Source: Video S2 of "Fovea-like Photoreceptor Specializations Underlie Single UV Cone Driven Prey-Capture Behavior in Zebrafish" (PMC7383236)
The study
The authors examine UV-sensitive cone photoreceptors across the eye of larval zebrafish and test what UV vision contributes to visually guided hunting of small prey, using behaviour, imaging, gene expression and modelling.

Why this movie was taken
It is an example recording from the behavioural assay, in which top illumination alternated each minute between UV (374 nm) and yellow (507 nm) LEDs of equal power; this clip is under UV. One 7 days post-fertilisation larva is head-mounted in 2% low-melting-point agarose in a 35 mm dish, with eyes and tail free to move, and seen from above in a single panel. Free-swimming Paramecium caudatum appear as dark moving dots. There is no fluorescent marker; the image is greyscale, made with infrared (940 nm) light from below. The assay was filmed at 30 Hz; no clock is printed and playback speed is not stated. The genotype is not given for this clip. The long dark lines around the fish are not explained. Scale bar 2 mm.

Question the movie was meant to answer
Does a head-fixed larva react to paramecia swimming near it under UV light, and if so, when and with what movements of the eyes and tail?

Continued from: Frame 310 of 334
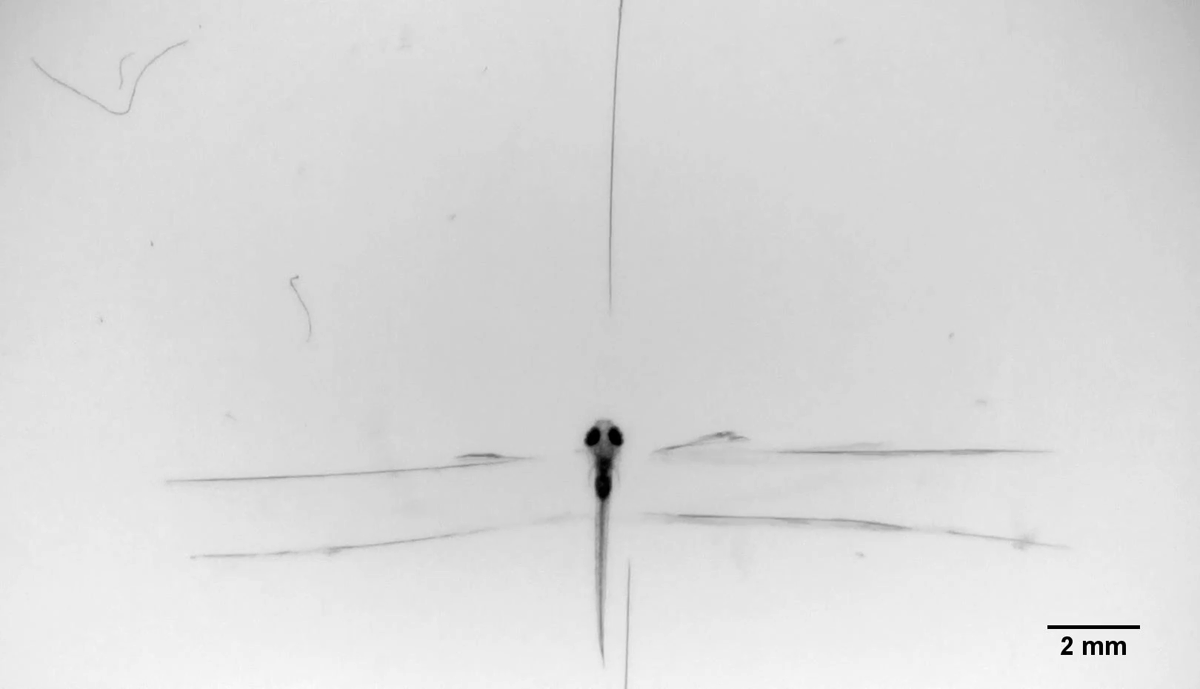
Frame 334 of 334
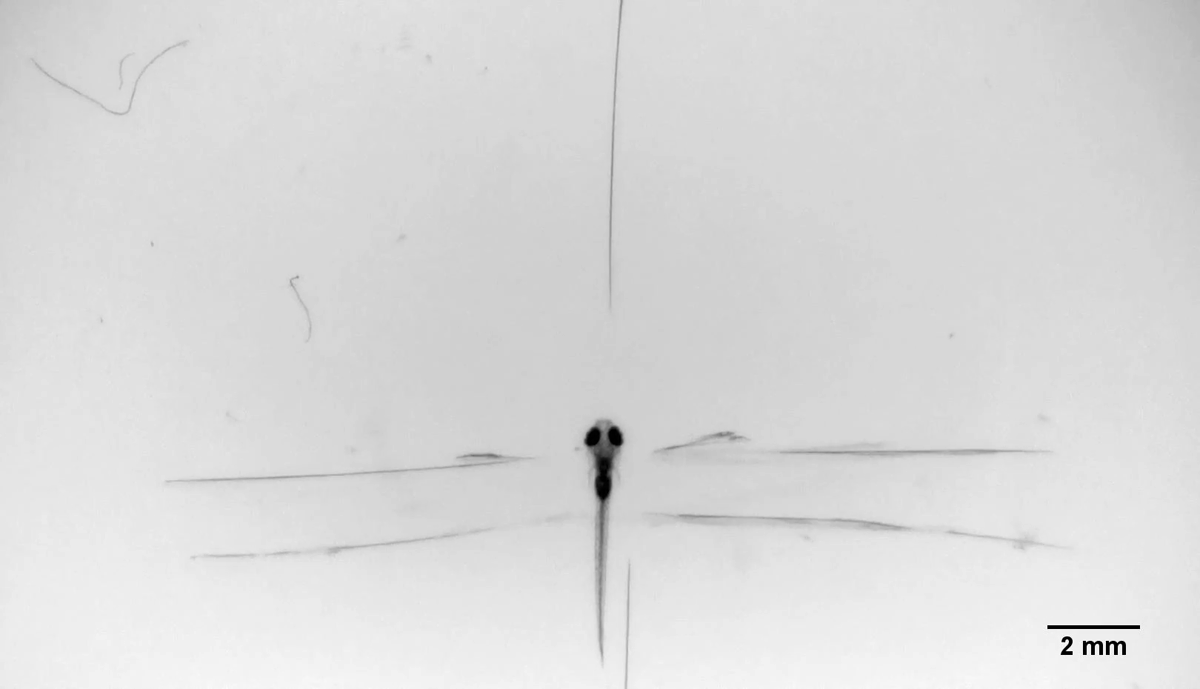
The larva ends the movie as it paused, with its hunting gaze partly held and its steering command silent. Its eyes stay converged, now for almost 7 s, at about 36° against 5° at rest and 55° during the rightward bends. The tail lies straight with no visible hook, nearly 4 s after the last one. Drive to the eye muscles has therefore outlasted the tail bursts by seconds while slowly decaying, but the movie stops before any abrupt divergence could show when the hunt ends.

Most resolvable prey remain poor targets: swimmers to the left and the far right move away, one on the left from nearly 4 to just over 5 mm, while the one behind and to the right closes only to about 4.7 mm. The paramecium that crept up beside the head stays about 0.2 mm behind and outside the left eye, hardly moving, perhaps resting against the agarose or at another depth. The tail stays still despite this neighbour. Its rearward position or slow movement may make it a poor cue, or motor drive may have waned.

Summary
The larva couples two motor outputs: eye convergence, which aims both retinas ahead, and one-sided tail bends, which would steer a free fish. Known circuits run from retina through tectum and pretectum to hindbrain and spinal cord; only their output is visible here. Times assume 30 Hz.

For about 4 s the larva rests, eyes about 5° from parallel and tail straight, even as a paramecium comes in from the right and crosses in front of the snout at about 2.5 s. At 4.2 s the eyes converge to about 44°, the right eye turning more, as the far tail bends left, probably toward that paramecium, now about 2 mm away. The tail hooks left again at 4.3 s, then straightens while the paramecium leaves. After a brief two-sided swing near 5.9 s, the left eye steps about 11° further toward the nose at 6.3 s, in the same frame as a hook to the right. Rightward J-bends follow until 7.1 s, strongest near 7.0 s, perhaps toward a faint swimmer that passes ahead and to the right. Convergence peaks at about 55°. The tail then settles straight, while convergence decays to about 36° by the end at 11.1 s.

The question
The movie answers partly. The larva clearly makes hunting-like movements with paramecia nearby: eye convergence with left-directed tail bends (frames 126–131), then a second eye step with repeated rightward J-bends (frames 189–214). Bends confined mostly to the far tail, combined with lasting convergence, favour hunting over escape or a spontaneous turn.

What triggers each bout is less certain. The first response follows the close pass by about 1.7 s, depth is hidden, and the rightward target is faint. Prey-capture tail beats in other larvae run at about 30 Hz [PMC3650304], as fast as the filming, so the beat-by-beat rhythm and any brief counterbends cannot be read here. A single UV clip with no prey-free or yellow-light comparison cannot show that UV vision is responsible.

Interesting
1. The eyes converge in two steps, each in the same frame as a turn: the right eye leads with the left bend (frame 126), the left eye steps with the right hook (frame 189). The intervening two-sided swing (frames 174–179) moves no eye. This matches two-step convergence described in other larvae [PMC3650304], but here the second step goes with a turn to the opposite side, so it could instead be a gaze shift to a new target. The movements are clear; the reason is uncertain. Move a virtual prey to the other side mid-hunt and see which eye moves.

2. The larva bends right repeatedly while a paramecium passes about 1 mm to its left (frames 201–227), and stays still when it creeps to about 0.2 mm behind the left eye (frames 310–334). This could be selective attention to one target, or the left one may lie at the wrong depth or too far back. Confidence is low. Present two virtual prey at controlled positions, or track paramecia in three dimensions.

3. Convergence outlasts the last tail hook by nearly 4 s but drifts down by roughly a third. The hunting state may sustain itself while its command fades, or the fixed head may delay its end. The dissociation and decay are clear, their cause uncertain. Remove virtual prey mid-hunt while imaging pretectal and oculomotor neurons.

